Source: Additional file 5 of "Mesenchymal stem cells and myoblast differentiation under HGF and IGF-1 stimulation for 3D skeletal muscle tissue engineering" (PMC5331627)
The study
The authors grow rat bone-marrow mesenchymal stem cells (MSCs) and primary rat hind-limb myoblasts, alone or together, and test how growth factors and 3D matrices affect muscle differentiation.

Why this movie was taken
To follow living cells of both types in one dish. MSCs stably express GFP (green); myoblasts were labelled beforehand with the dye CM-DiI (red). They were seeded 1:1 in a 12-well plate; after 6 h the medium was changed to basic differentiation medium (2% horse serum, dexamethasone, bFGF; no added HGF or IGF-1). Fluorescence time-lapse at 37 °C and 5% CO2, one picture every 10 min for about 5 days. Single panel, red and green merged; the printed label "Vergrößerung: 10 x" means magnification 10x. No clock or scale bar is visible in the two frames checked. Four positions were filmed; which one is shown is not stated, and the exact time per movie frame is uncertain.

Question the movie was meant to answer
How do the two labelled cell populations behave, and how do they relate to each other, over several days in shared culture?

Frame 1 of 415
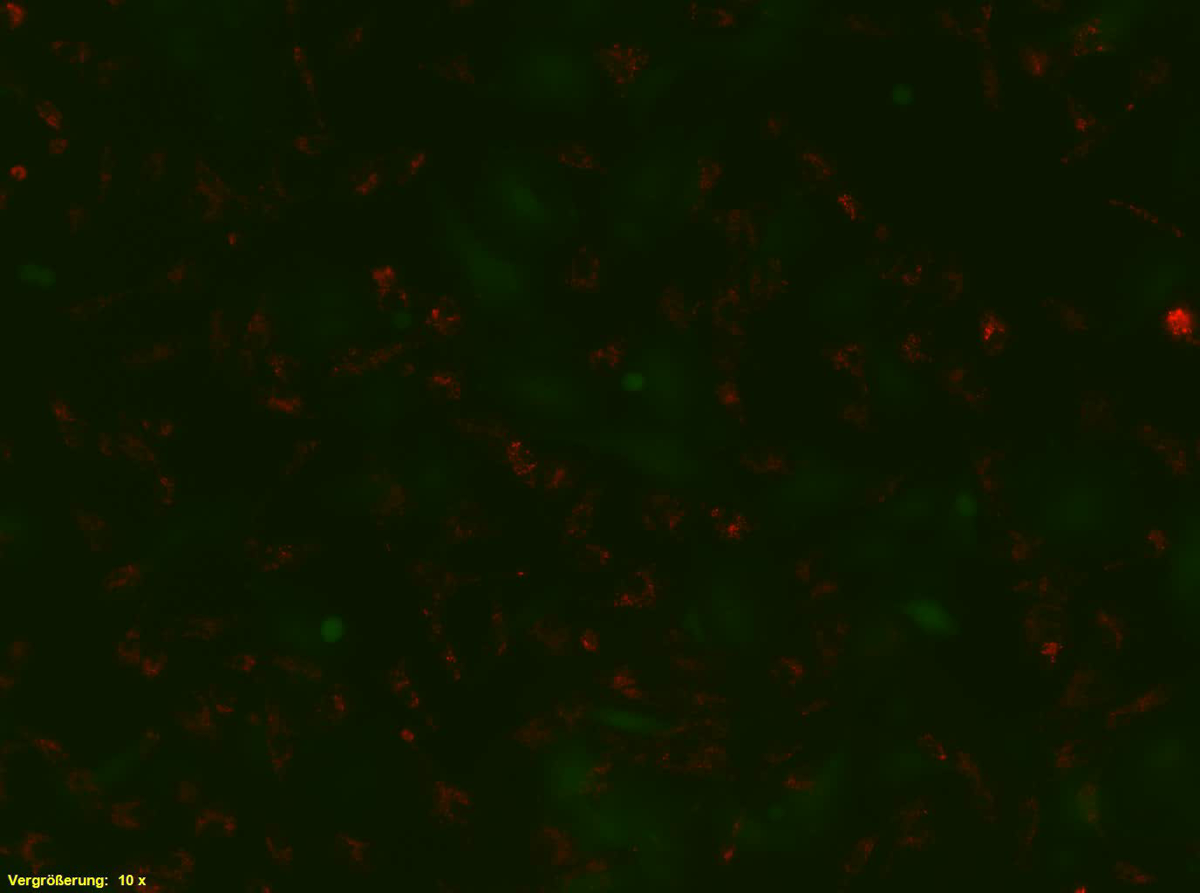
Two cell populations share this dish: mesenchymal stem cells (MSCs), which make GFP continuously, and myoblasts, the committed precursors of skeletal muscle. In other myoblast cultures, low serum pushes cells out of the cell cycle; they then align and fuse into multinucleated myotubes. The bFGF here may instead favour continued division, and no HGF or IGF-1 was added. The experiment asks whether the MSCs divide, migrate, mingle with the myoblasts or perhaps join them. GFP is inherited and renewed, whereas CM-DiI is a finite membrane dye that is diluted by division and can pass to neighbours in debris, so a double-labelled cell would not by itself prove fusion.

At the start, both populations are mostly attached and intermixed, with no obvious sorting. The MSCs are broad and flat, their cytosolic GFP spread thinly and therefore faint; a few compact, bright ones are rounded, and could be unspread, dividing or dying. The myoblasts are smaller, many short or spindle-shaped, with CM-DiI in grains, probably because the labelled membrane has been internalised into vesicles. They appear to outnumber the MSCs despite 1:1 seeding, though dim MSCs may be missed. The myoblasts lie in varied directions, and I see no clear myotubes, so this looks like a population before fusion.

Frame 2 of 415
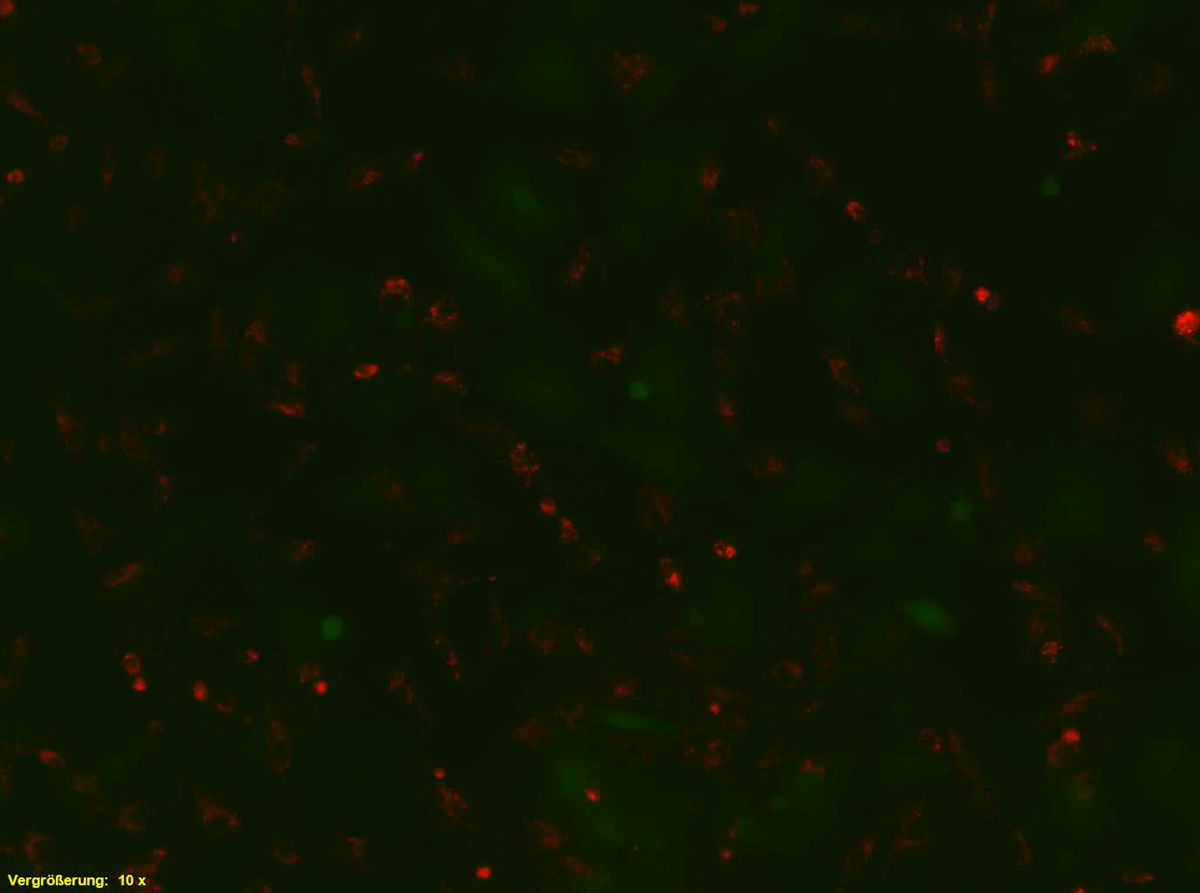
Some myoblasts have pulled in while the MSCs have barely changed. Scattered across the field, about fifteen myoblasts that were spread, grainy patches are now small, compact and bright; most of the others keep their spread form. Retraction would pack the dye-loaded vesicles into less area, so the brightening need not mean more dye. So many cells rounding in one step argues against mitosis as the main cause. More likely, actomyosin contraction is outpacing adhesion, perhaps after a disturbance such as the medium change, cooling or illumination; early death is possible in some. A focus shift alone fits poorly, because neighbouring flat MSCs keep their outlines.

Some myoblasts also seem displaced among stationary MSCs, suggesting that they are more motile or less firmly attached, though identities are uncertain across this step and its real duration is unclear. Two of the compact MSC sites have emptied, while a similar bright body appears elsewhere, so these were probably loosely attached or floating cells. Others remain in place. No fusion or alignment is evident.

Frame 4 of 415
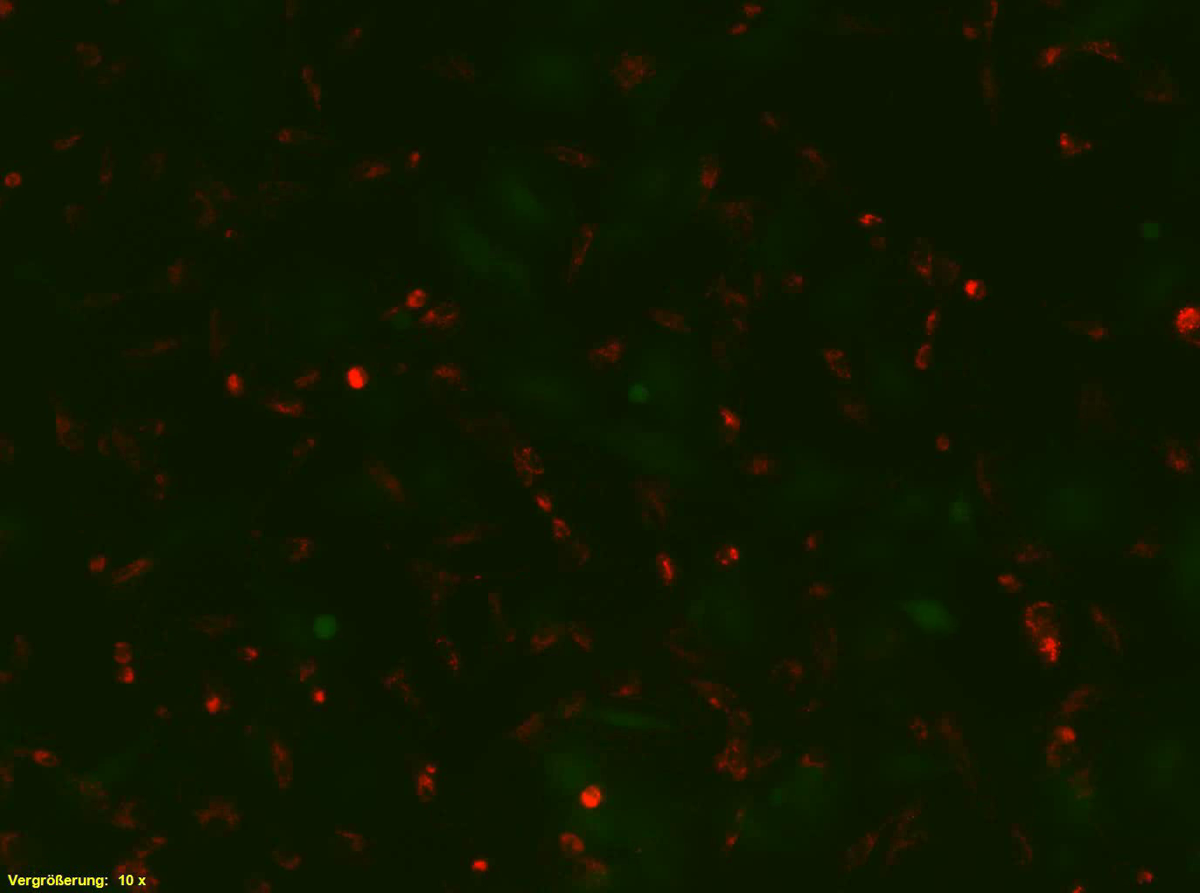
Most myoblasts now hold their positions and change shape only slightly, so the earlier retraction has not become general detachment. Many still carry CM-DiI in grains around a dark oval, probably the nucleus, which fits dye held in internalised vesicles.

A few individuals go further. One myoblast beside the pale MSC patch low in the field was small and compact; it is now a larger, evenly bright disc, and an elongated one left of centre has also rounded. Both show a faint darker band. In dividing cells, condensed chromosomes exclude vesicles and could produce such a band, so mitotic rounding is plausible for these two. Dying or loosening cells can also round up, and no daughter pair is visible yet to decide it.

The flat MSCs and most compact ones stay put, but the compact MSC at the upper right has apparently shifted, suggesting weak attachment. A short file of myoblasts near the centre remains as separate cells, with no sign of fusion.

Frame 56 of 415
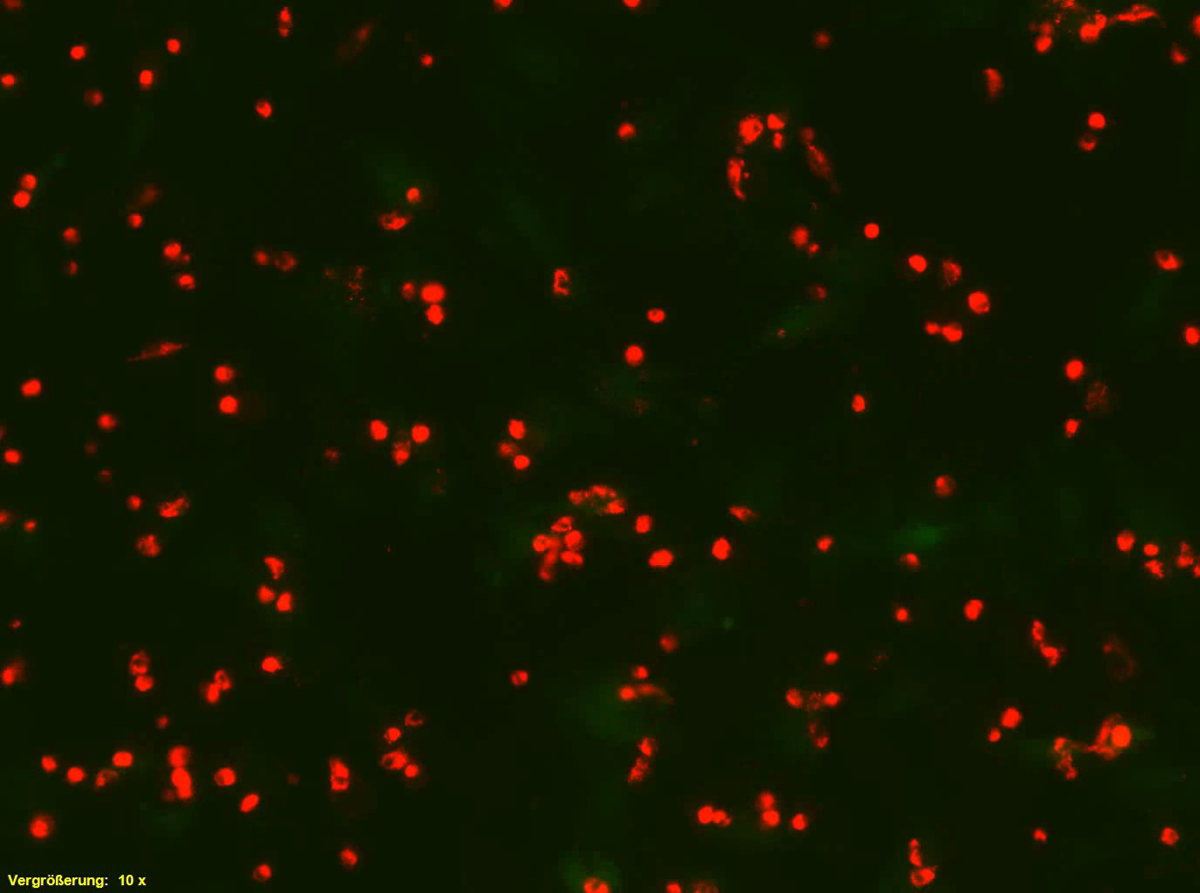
Across the field, myoblasts have retracted into compact, often round bodies, so the early pulling-in has become general, contrary to my last note. Compact bodies rise from about 30 to over 100 within eight frames, reach about 125 by frame 24 and then persist, too long for mitotic rounding. The rounded myoblast left of centre apparently stays a single disc, which weakens my division reading. Sustained loss of spreading, from weak adhesion, light or dye stress, or early death, is more likely. Dye vesicles gathering around nuclei could exaggerate it, since CM-DiI may not show thin cell margins; the background and GFP stay level, so a brighter exposure does not explain it.

Scattered myoblasts near the centre later gather into a clump, by migrating or by being carried on faint MSCs. Its members stay distinct, so this is aggregation, not visible fusion.

The MSCs, by contrast, keep spreading and appear to divide. Near the centre, one condenses into a single GFP disc, then lengthens and parts into two; at the right, another stays rounded for about three frames, then splits into touching halves that flatten; later a third parts into two spindles beside a compact MSC. The long-rounded MSC on the left fades as a flat GFP-positive area appears in its place, so it probably spread.

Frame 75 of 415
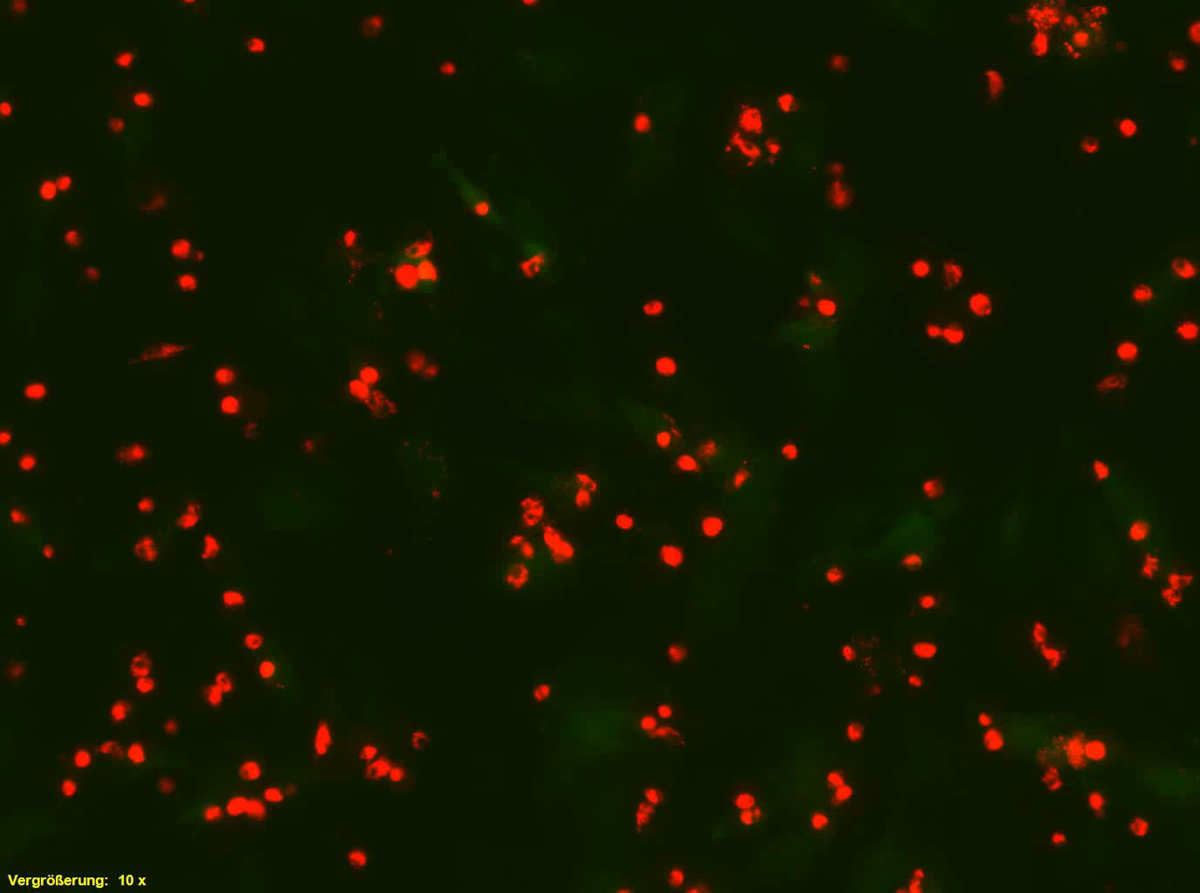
The MSCs now look like the mobile partners, probably carrying many of the compact myoblasts. Round CM-DiI bodies over or beside faint GFP-positive cells change position together, while the five-cell group at upper right and the spindle and pair at left hardly move. A triplet left of centre gradually opens into a file with the body below it, as if drawn out along a lengthening, barely visible cell. Such bodies may be stuck to MSCs or engulfed by them; these images cannot distinguish the two.

The central clump first tightens, then loosens into separate bodies, so that aggregation was reversible and not fusion.

MSC division continues. Near the upper left, an MSC condenses into one GFP disc, is two touching bodies a frame later, and then two separate cells: one joins the neighbouring trio of CM-DiI bodies, the other lengthens into a spindle with a body on it. Just above centre, an MSC with CM-DiI bodies rounds, lengthens and respreads over a wider area as the bodies part, though its daughters are less clearly resolved. Rounding concentrates cytosolic GFP and respreading thins it, which is why these cells flash and then nearly vanish.

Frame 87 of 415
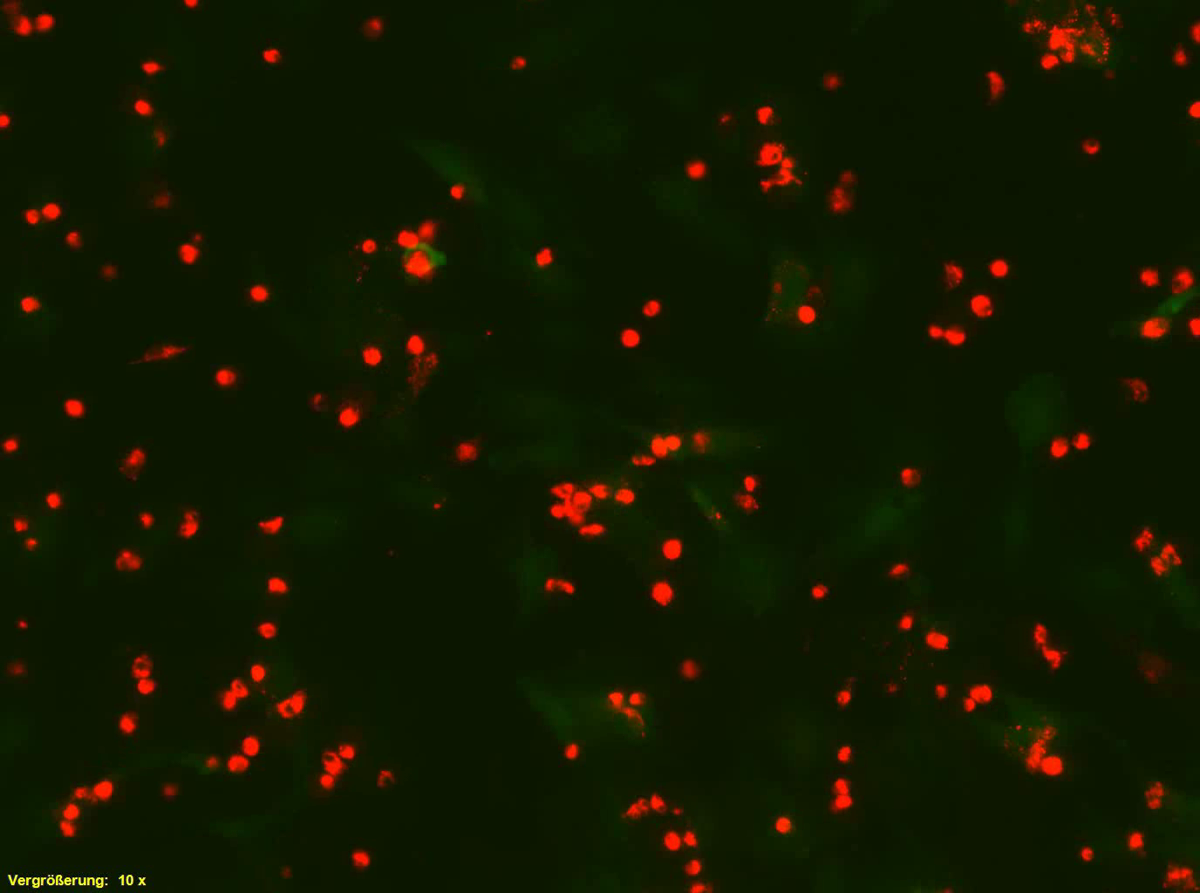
Several MSCs now divide. At the central clump, a faint MSC condenses into one GFP disc and then two adjacent bodies. One draws away downward, rounds briefly, then flattens until it is barely visible. Similar paired GFP bodies appear above and right of centre, each gone within a few frames, as expected if daughters quickly regain adhesion. Chromosomes are unlabelled, but a single rounded cell becoming two is hard to explain as two neighbours contracting together.

At the right, GFP brightens along a file of CM-DiI bodies, then the file splits: two bodies end beside a newly spread MSC, while others stay with a GFP-positive cell below. Division is probably sharing out attached or engulfed bodies, giving double-labelled cells without fusion. The large MSC at lower centre also elongates and respreads as its dye bodies shift.

Left of centre, the daughter MSC beside the trio becomes compact and closes around a CM-DiI body, which for several frames lies in a gap in the GFP. An engulfed body would displace cytosol like this, so uptake is likely there. Most isolated compact myoblasts and the left-hand spindle move little. The central clump regathers, its members still distinct, and no myotubes are evident.

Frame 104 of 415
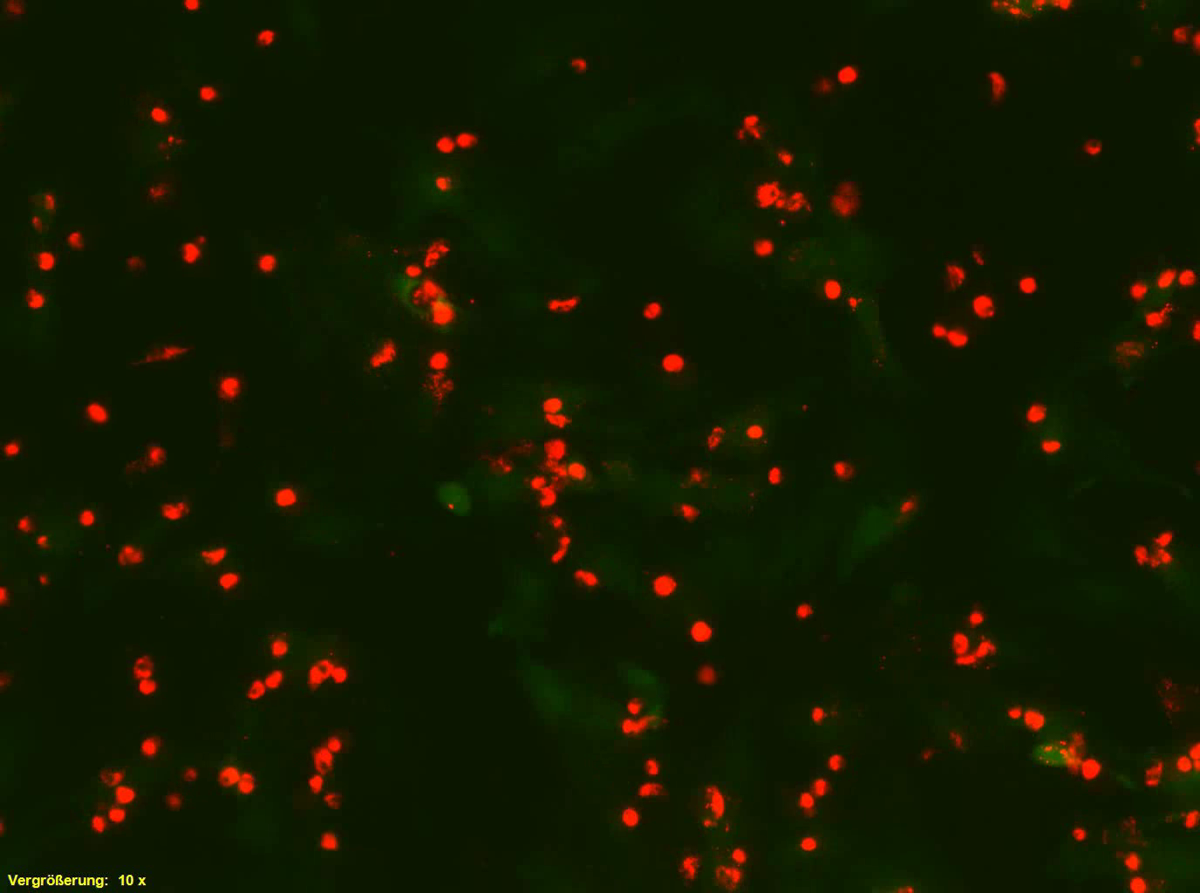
MSCs are repeatedly rounding, dividing and respreading, and the attached or engulfed myoblast bodies are redistributed as they do so. In the central clump, GFP gathers into a disc beside the CM-DiI bodies, appears as two lobes, then fades as the clump opens into a file. At lower left, a chain gathers around a faint GFP patch that brightens, before the bodies separate into two groups. That is what an MSC dividing and sharing its cargo between daughters would produce, though contraction followed by spreading in two directions could look similar.

Brief paired GFP bodies also appear left of centre, at two sites. One is a single rounded MSC that becomes a pair and respreads within about three frames, with only one CM-DiI body beside it. Another MSC has just become compact left of centre, with only a tiny CM-DiI speck, so a large myoblast load is not needed for rounding.

The left-hand spindle and several compact myoblasts barely move. At upper right, the clump's GFP-positive carrier contracts, then shows two parts, one drawing away while the other keeps the bodies, before the clump travels out of view. Bodies remain separate, with no myotubes visible.

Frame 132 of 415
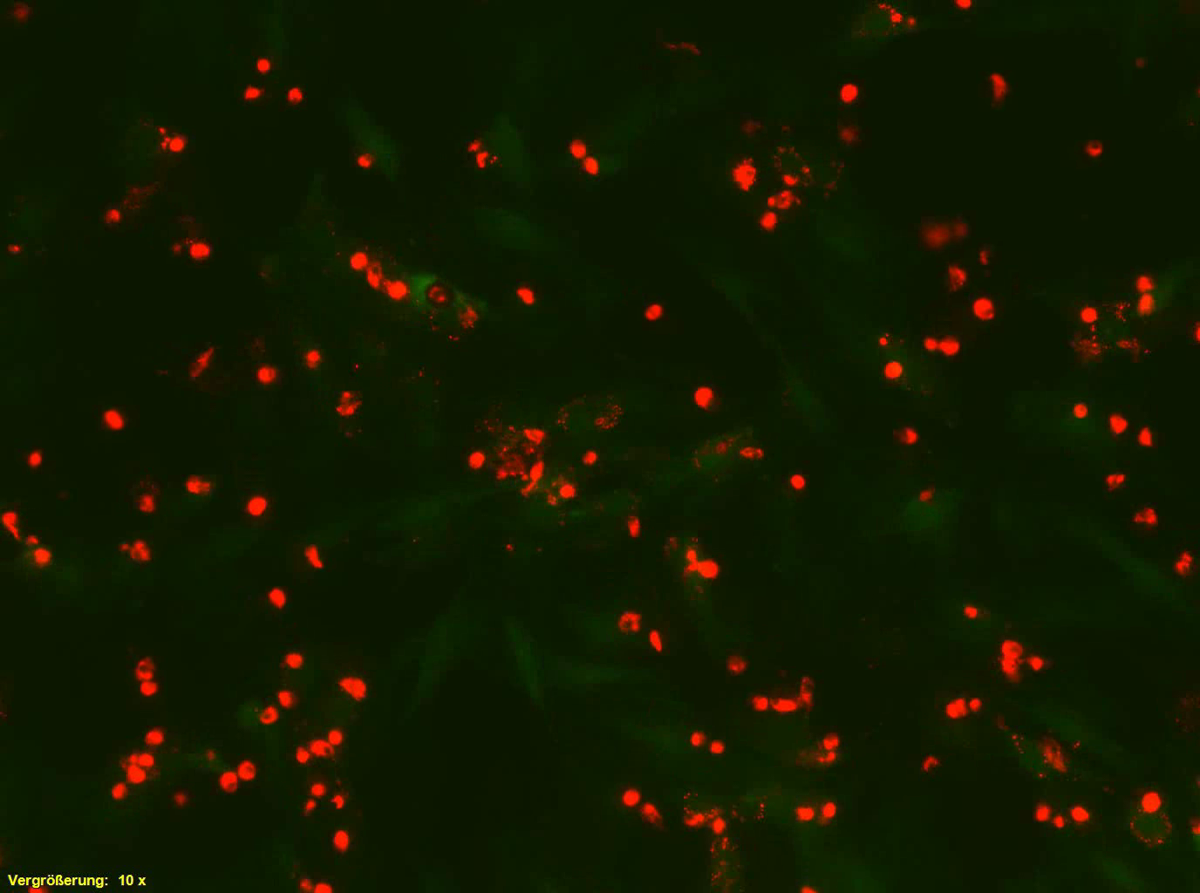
The myoblast-derived dye is increasingly spread through cells as fine grains, probably because MSCs are taking up and breaking down attached or dying myoblasts. In the central clump, two compact CM-DiI bodies give way to a grainy streak, then to grains around an unstained oval, probably a nucleus. Similar grain-filled outlines appear at upper right and lower right, and a spindle right of centre carries both grains and faint GFP. Respreading myoblasts lying over MSCs could look alike.

Left of centre, one ringed CM-DiI body stays within a bright MSC, bordered by a dark rim, while that cell elongates. A vacuole that excludes GFP would look like this; in other cultures, MSCs that engulf dying cells show such voids in their cytoplasm [PMC10349065]. Engulfment now seems more likely than simple sticking.

Above it, an MSC among several bodies condenses into one GFP disc, splits, and ends as two spread MSCs, each with CM-DiI bodies. This strengthens the idea that division shares out cargo. Three more GFP pairs, farther left, right of centre and near the top, form with little dye in them, so division does not depend on cargo. MSCs at lower centre become slender and fan out. No myotubes are visible.

